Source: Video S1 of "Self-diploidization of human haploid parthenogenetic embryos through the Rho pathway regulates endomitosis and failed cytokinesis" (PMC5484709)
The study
The authors activate in vitro matured human oocytes without sperm (calcium ionophore A23187, then puromycin), keep those that extrude the second polar body and have one pronucleus (haploid parthenotes), and follow them by time-lapse to ask whether, when and how such embryos change ploidy during preimplantation development.

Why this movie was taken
It is one of five example recordings illustrating the cleavage behaviours seen in haploid parthenotes during the initial cell cycles. One embryo is filmed in a well of an EmbryoSlide in an Embryoscope incubator (G-1 Plus medium, 37.5 °C, 6% CO2, 5% O2). Single greyscale panel, no fluorescent marker. Images were recorded every 10 min. Labels in the frame give the well (Well 6) and a clock in hours, running from 24.1 h to 38.6 h; the clock's zero point is not stated. Some movie frames are repeats. No scale bar is given.

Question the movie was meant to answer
How does this embryo behave over the recorded period: does it divide, when and in what way, and what happens to its nucleus?

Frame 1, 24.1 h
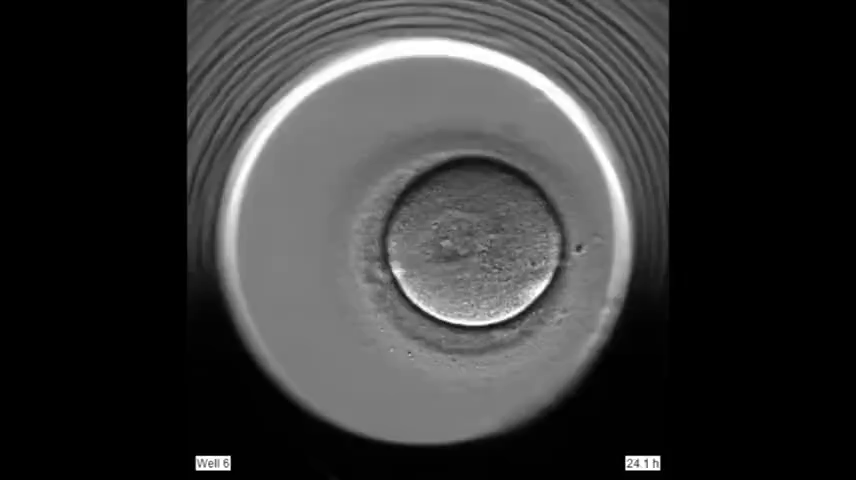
This is a human egg that began development without sperm, and at 24.1 h it is still one undivided cell: a single round, smooth-edged cytoplasm with no furrow, lying inside a faint, broad halo that is probably the zona pellucida. Ionophore supplied the calcium rise that sperm normally triggers, and puromycin blocked protein synthesis, so cyclin B could not be rebuilt and the egg left meiotic arrest. Because it extruded its second polar body and formed one pronucleus, it should hold a single maternal chromosome set.

In a fertilized human egg, sperm also brings the centrioles that can help organise the first spindle. This egg must organise its spindle poles from maternal material, which may make division less reliable. The recording tests whether chromosome segregation and cytokinesis stay coupled. Two daughters with one nucleus each would be consistent with haploidy, whereas copying the DNA without completing division could double the genome; without a DNA marker, ploidy can only be inferred.

The cytoplasm is coarser and more uneven near the centre, and a faint curved edge caps this patch on the side of the nearer cortex. This is probably the pronucleus, still intact, or the zone of organelles around it. I cannot follow the edge all the way round or pick out definite nucleoli, so the reading is tentative. Neither polar body is clearly resolved.

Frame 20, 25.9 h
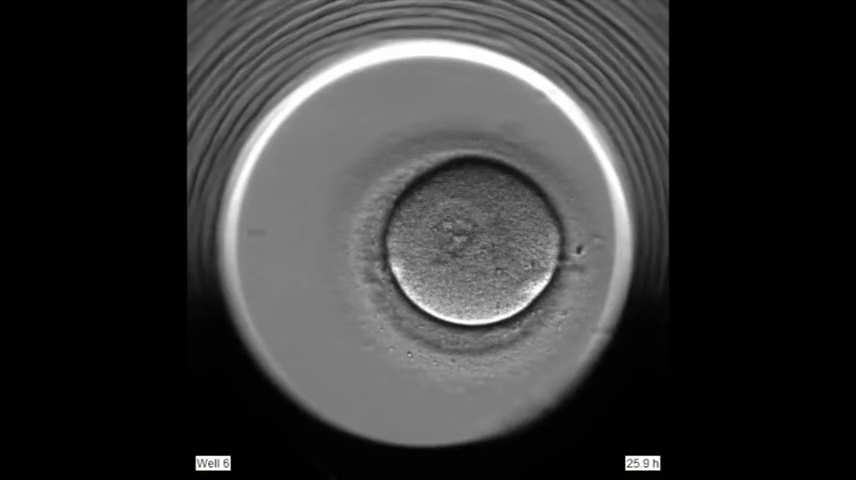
The embryo has not entered cytokinesis. Over these 1.8 h it stays one round cell with a smooth cortex and no furrow, so the contractile ring has not begun to pull the surface inward.

The textured patch just off-centre persists throughout and by 25.9 h looks like a compact, roughly round area with a few coarse bodies inside, while the cytoplasm around it appears more evenly granular, though video compression may add to that. The curved edge that caps it also persists and advances toward the nearer cortex by about a twentieth of the cell's width. This is probably the single pronucleus with its nucleolar precursor bodies, growing or being carried outward, or the organelles gathered around it. Its persistence favours interphase, because in fertilized human eggs the pronuclear area clears at breakdown and cleavage typically follows about two to three hours later. I still cannot trace a continuous envelope, so this remains tentative.

If that reading is right, the egg is probably finishing DNA replication or waiting in G2 until cyclin B–CDK1 activity is high enough to trigger mitosis. Nothing visible yet bears on a change in ploidy.

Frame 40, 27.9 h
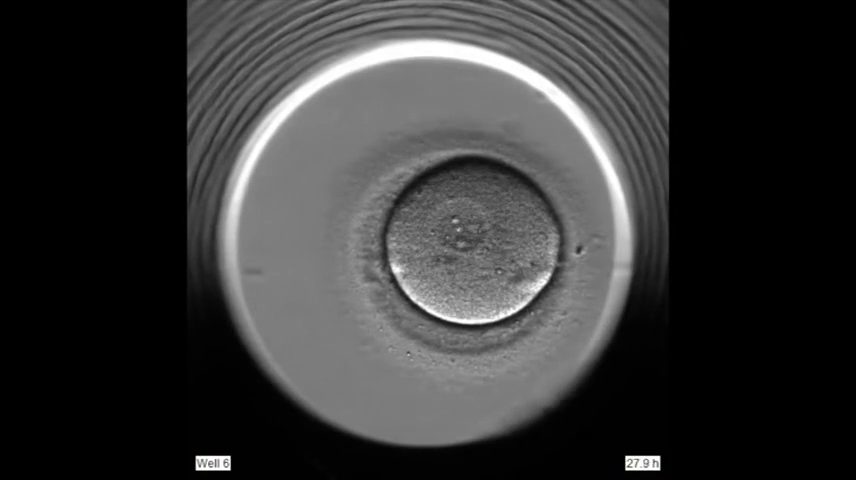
The embryo is still in its long first cell cycle: two more hours pass without a furrow or any lasting change in cell outline, so cytokinesis has not started.

What does change is inside. The coarse bodies of the central patch keep rearranging and show up as a few discrete bright spots by 27.9 h, while the patch stays in about the same place. The curved edge on the side toward the nearer cortex is still present, becomes clearer and moves outward only slightly; it may be part of the pronuclear envelope or the edge of a surrounding organelle zone. If the spots are nucleolar precursor bodies, their movement inside a persisting nucleus fits interphase, since such bodies are known to migrate within human pronuclei (PMC9853468). They could equally be vesicles or organelle clusters carried by microtubules or cytoplasmic flow, and small focus shifts could add to the change.

The patch has not cleared, so I see no convincing envelope breakdown, and the interphase reading holds tentatively. The frames cannot show whether DNA replication is complete.

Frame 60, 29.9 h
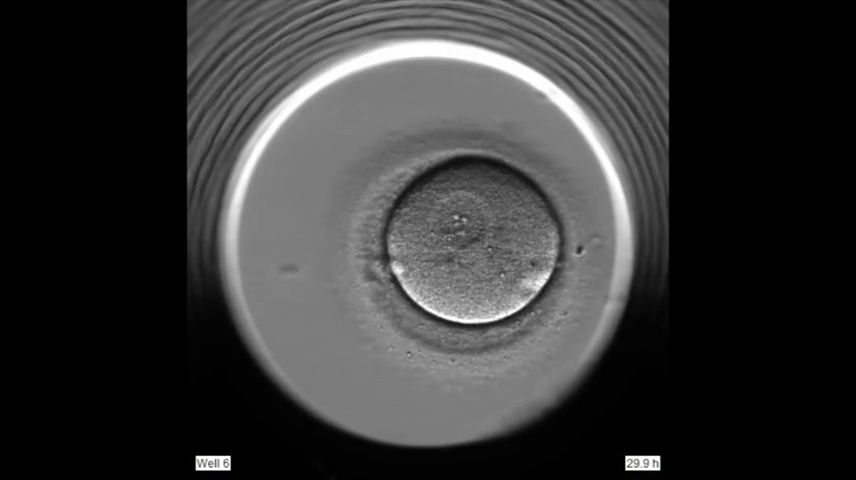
The embryo still shows no sign of cytokinesis, and its nuclear region is moving and reorganising rather than dissolving. The curved edge now wraps around more of the central patch and has come a little closer to the nearer cortex, about a tenth of the cell's width beyond its position at 24.1 h. Inside it the bright bodies group and loosen repeatedly: they lie close together at 28.3 h, spread again around 29 h, and by 29.9 h form a tight group of three or four within the curve, with coarser, darker material on the side away from it.

A persistent curved boundary around mobile bodies strengthens the interphase reading, because nucleolar precursor bodies in human pronuclei move extensively and change their pattern (PMC9853468). But the curve, if completed, would span roughly a third of the cell's width, large for a pronucleus, so it may instead mark the edge of an organelle-poor zone around it. The bodies could also be vesicles or organelles carried along microtubules, and some may pass in and out of focus.

Loss of the curve and of the bodies would be the most useful sign of mitotic entry; neither has occurred, and ploidy remains unresolved.

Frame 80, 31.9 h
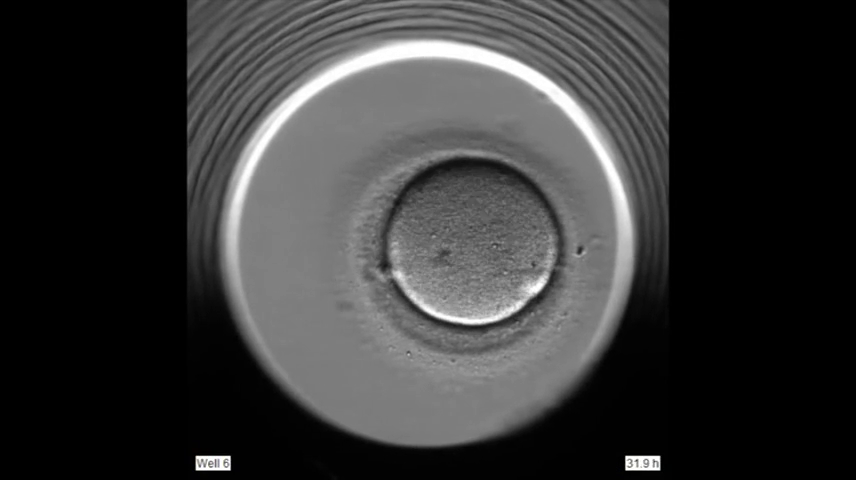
The embryo has probably entered its first mitosis, with the pronucleus breaking down between 31.3 and 31.4 h. Before that the whole nuclear region moves back toward the cell centre by about 6% of the cell's width, mostly between 30.6 and 31.1 h: both its curved edge and its dark far side shift, while debris outside the cell stays still. The clustered bodies spread apart by 30.9 h, and all but about one have faded by 31.3 h, when a faint rounded boundary about a third of the cell's width still encloses a smoother area. One image later, at 31.4 h, boundary and bodies are gone, leaving evenly granular cytoplasm. Nearby cytoplasmic granules stay visible, so a focus shift alone is unlikely.

This order matches fertilized human eggs, where nucleolar precursor bodies shrink and vanish before the pronuclear membranes (PMC4380896). It fits rising cyclin B–CDK1 activity, which in other cells disassembles nucleoli, then dissolves the lamina and nuclear pores. Loss of the bodies together with the boundary supports nucleolar precursor bodies inside one pronucleus over drifting vesicles. The inward shift could be microtubule-driven centring, but nothing here reports the force.

A spindle is probably assembling now, but neither it nor the chromosomes can be seen. The cell remains round without a furrow, so whether cytokinesis will follow, and with it the ploidy outcome, is still open.

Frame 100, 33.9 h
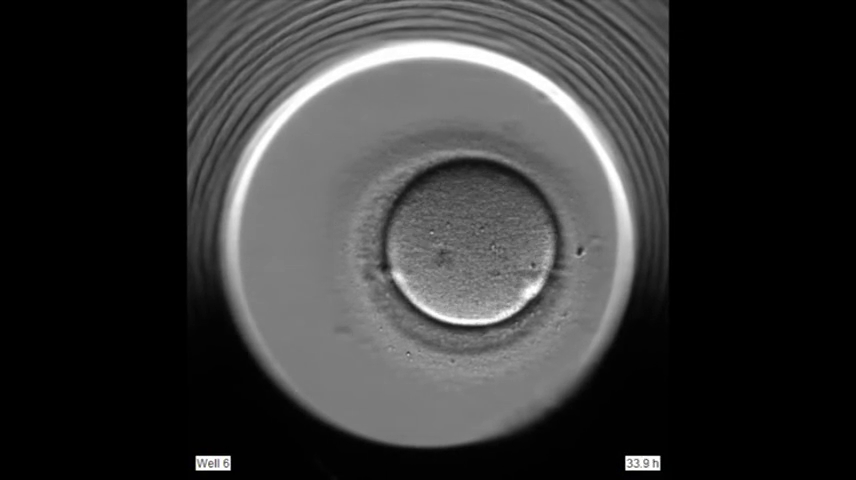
The embryo is probably still in its first mitosis. Since the pronucleus disappeared at about 31.4 h, its cytoplasm has stayed evenly granular, with no new nuclear outline and no furrow through 33.9 h. The few small bodies near the centre fade in and out between frames without gathering inside a boundary, so I do not read them as a re-forming nucleus. A dark granular patch to one side of the centre stays in place, which makes a focus change an unlikely reason for the missing nucleus.

About 2.5 h after breakdown, this is not yet a clear delay: in one series of fertilized human eggs the median from pronuclear fading to two cells was 2.7 h, with a long tail (PMC4380896). The spindle may still be gathering and aligning chromosomes, with the checkpoint holding off anaphase, but neither is visible. A furrow next would favour normal division; a nucleus re-forming in an uncleaved cell would point to mitosis without cytokinesis and possible genome doubling.

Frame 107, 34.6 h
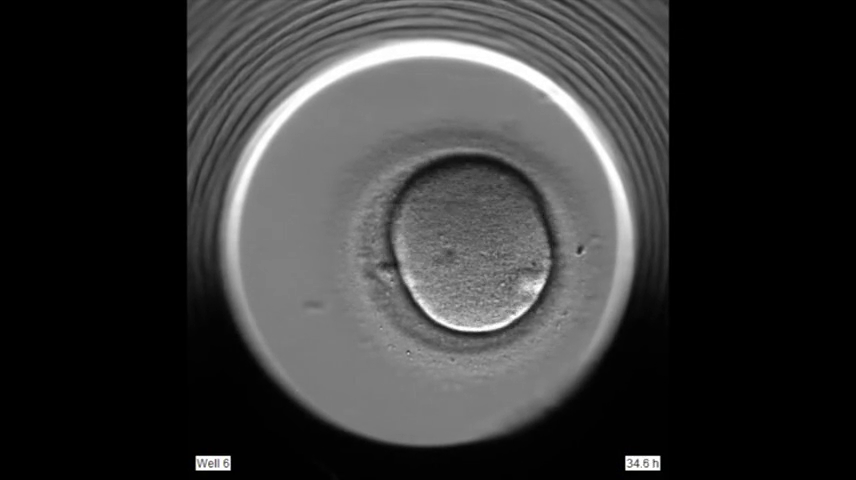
The embryo has begun to change shape, probably as it leaves metaphase and starts cytokinesis. It is still nearly round at 34.3 h, but by 34.4 h its flanks flatten, and by 34.6 h it is an oval about a tenth longer than wide. The flanks draw inward while the ends push out, so this is real elongation rather than a shift or focus change.

In other animal cells, anaphase spindle elongation goes with RhoA-driven actomyosin tightening around the equator and relaxation at the poles, which lengthens the cell before a furrow cuts in. That fits here, about three hours after pronuclear breakdown, near the usual interval in fertilized eggs. No clear furrow has formed, and neither spindle nor chromosomes are visible, so a cortical contraction that later relaxes remains possible. No nucleus has re-formed. Whether a furrow forms across the short axis and closes fully will show if division is completed.

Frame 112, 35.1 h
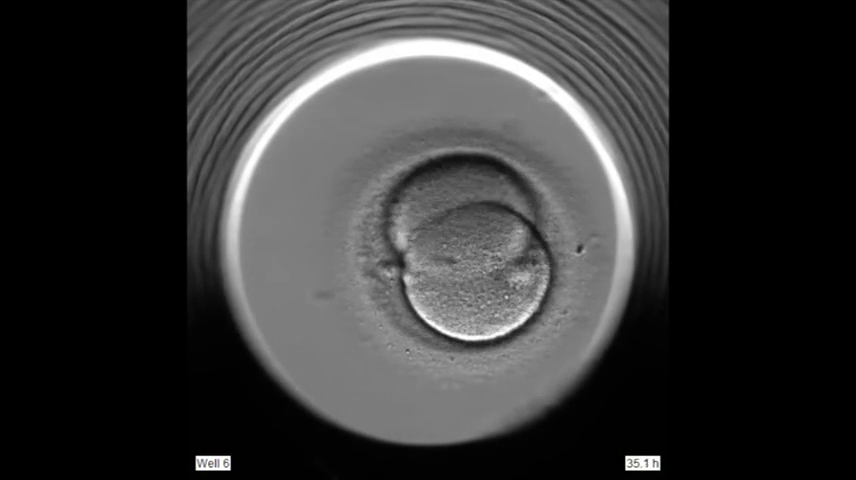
The embryo is carrying out its first cleavage, splitting into two similar-sized daughters about 3.5 h after pronuclear breakdown. One flank is slightly creased at 34.8 h. By 34.9 h the opposite flank is indented and a new curved cell edge appears across the cytoplasm, and by 35.1 h two rounded, partly overlapping blastomeres are outlined with a notch on each side. The elongation at 34.6 h therefore led into furrowing within about 20 min, which argues against a passing cortical contraction.

In other animal cells, the anaphase spindle directs RhoA to the equator, where an actomyosin ring draws the membrane inward. A single furrow giving two daughters suggests a functional bipolar spindle, despite the lack of sperm centrioles.

The overlap hides the plane between the cells, so I cannot tell whether the furrow has closed or could still regress. Neither daughter shows a nucleus yet; one in each would favour retained haploidy, without proving equal chromosome segregation.

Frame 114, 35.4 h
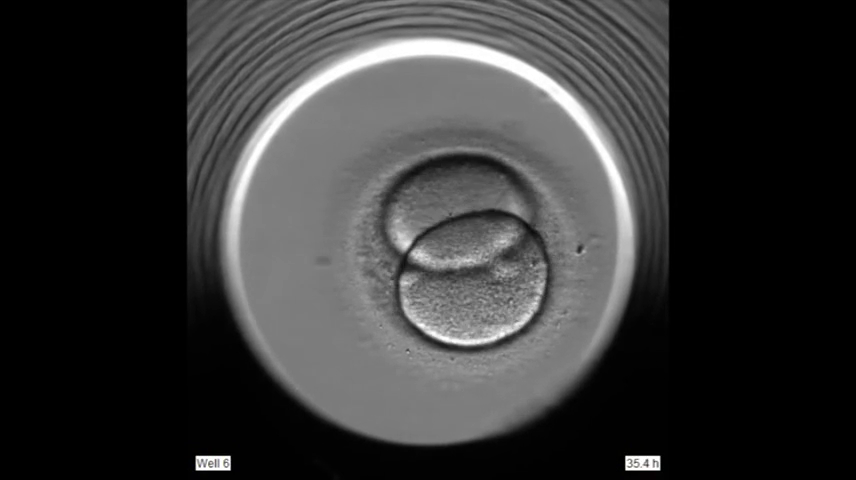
The embryo appears to have finished the ingression phase of its first cleavage and is now two similar-sized blastomeres. At 35.1 h only one daughter's edge could be followed across the cytoplasm. By 35.3 h the other daughter's edge appears too, and by 35.4 h both are sharp and cross in a narrowing, lens-shaped overlap, as expected if two separate cells lie partly over each other on a tilted division plane. The daughters shift slightly apart, and the nearer one broadens rather than rounding up further.

The contractile ring has probably narrowed to a thin midbody bridge while new membrane is added along the cleft. Final abscission cannot be seen; in other embryos, sister blastomeres can stay joined by such a bridge well into the next interphase. The furrow has sharpened rather than regressed, so failed cytokinesis now looks less likely as a route to genome doubling here.

Neither daughter shows a nucleus yet, so chromosome distribution remains untested.

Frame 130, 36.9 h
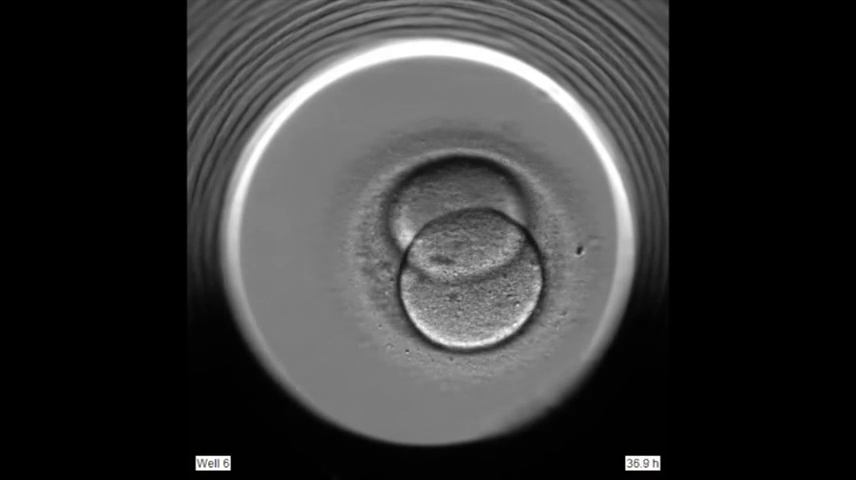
The two blastomeres go through a brief spell of cortical activity and then settle into a stable two-cell embryo. At 35.6–35.8 h their facing edges become wavy and the nearer cell's inner side flattens. By 36.1 h its edge is smooth again, and by 36.9 h it is almost circular. In other dividing cells, actomyosin left at the cleavage cortex can keep contracting until RhoA activity falls, so this is probably late-cytokinesis ruffling followed by relaxation to even cortical tension.

The lens of overlap widens from 36.1 h as the cells round and settle against each other. The narrowing I noted at 35.4 h was therefore temporary, but both cell edges persist across the overlap, so I see no sign of the furrow regressing.

Small granular patches lie in the nearer cell and in the overlap, but neither has a boundary I can call a nuclear envelope. About two hours after cleavage, nuclei may be small or out of focus, so chromosome distribution and ploidy remain unresolved.

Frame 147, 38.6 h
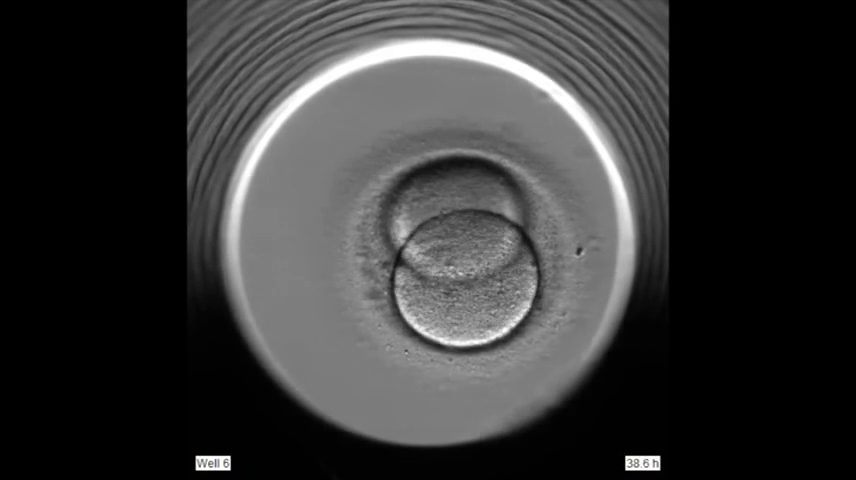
The embryo remains a quiet two-cell embryo to the end of the recording, about 3.5 h after cleavage, with no further division and no sign of fusion. Both cell edges persist while the nearer blastomere shifts slightly sideways against its sister, leaving the overlap more symmetrical. This is probably passive settling.

The dark granular patch in the overlap fades after about 37.6 h, while the one in the nearer cell lasts to the end; neither gains a boundary. The overlap patch lies close to where the dark granular patch sat before and during division, so these are more likely inherited organelle clusters than nuclei. The daughters are probably in their second interphase, since in one series of fertilized human embryos the median time from two to three cells was about twelve hours (PMC4380896). Nuclei would normally have re-formed by now, because in fertilized two-cell embryos they form directly after the first mitosis (PMC11805727); overlap or focus may hide them.

Overall, the embryo goes through one pronuclear breakdown followed by one apparently complete, near-equal cleavage. I see no failed cytokinesis that would double the genome, so the pattern is compatible with retained haploidy, but without visible nuclei or a DNA marker, missegregation or later doubling cannot be excluded.

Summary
This human egg was activated without sperm, so a single maternal chromosome set must be copied and segregated by a spindle built without sperm centrioles. From 24.1 to about 31.3 h it stayed one round cell, probably in interphase. Its presumed pronucleus showed a curved boundary from the start and coarse bodies, probably nucleolar precursors, that repeatedly grouped and loosened. The boundary moved toward the nearer cortex by about a tenth of the cell's width until about 30 h, then the whole nuclear region drew back toward the centre just before breakdown. The bodies spread by 30.9 h and mostly faded by 31.3 h, and the boundary was gone by 31.4 h, as expected when CDK1 activity drives nuclear breakdown. The cytoplasm then stayed evenly granular, consistent with a mitosis whose spindle and chromosomes were not visible. The cell elongated at 34.4–34.6 h and furrowed from 34.8–34.9 h, probably through actomyosin contraction at the equator. Two similar-sized blastomeres were outlined by 35.1 h and sharply bounded by 35.4 h. Their facing edges ruffled at 35.6–35.8 h, then relaxed. The embryo stayed at two cells until 38.6 h.

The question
The movie answers this partly. It clearly shows when and how the embryo divides: one cell at 33.9 h, elongating at 34.6 h, two near-equal cells at 35.1–35.4 h, and no regression or second cleavage by 38.6 h. Abscission itself cannot be seen. The nucleus is less certain. The probable pronucleus is followed from 24.1 h to 31.3 h and has gone by 31.4 h; no nucleus re-forms before cleavage, and none can be identified in either daughter afterwards. I saw no failed cytokinesis that would double the genome. That is compatible with retained haploidy, but ploidy and chromosome segregation were not measured.

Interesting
1. The presumed pronucleus shifts back toward the cell centre by about 6% of the cell's width shortly before breakdown, mostly between 30.6 and 31.1 h. Microtubule-driven centring could place the chromosomes for an equal division, without a second pronucleus to meet. The movement is well supported, because both of its edges shift while outside debris stays still; the cause is a guess. Live DNA and microtubule imaging, with dynein inhibition, would test this.

2. Furrowing begins about 3.4–3.6 h after nuclear breakdown, and two cells are outlined at about 3.7 h. In one series of fertilized eggs the median to two cells was 2.7 h, but with a wide range that includes this embryo (PMC4380896). Spindle assembly from maternal material may be slow, or the checkpoint may hold longer. The interval is well supported, but whether it is a delay, and why, is a guess from one embryo. Compare more parthenotes with fertilized eggs, imaging spindles and chromosomes.

3. The daughters show no identifiable nuclei 3.5 h after cleavage. Overlap or focus is the likeliest reason; delayed re-formation, micronuclei or an anucleate daughter are possible. Confidence in any defect is low. Focal stacks, DNA and lamin staining, and single-blastomere sequencing would distinguish these.

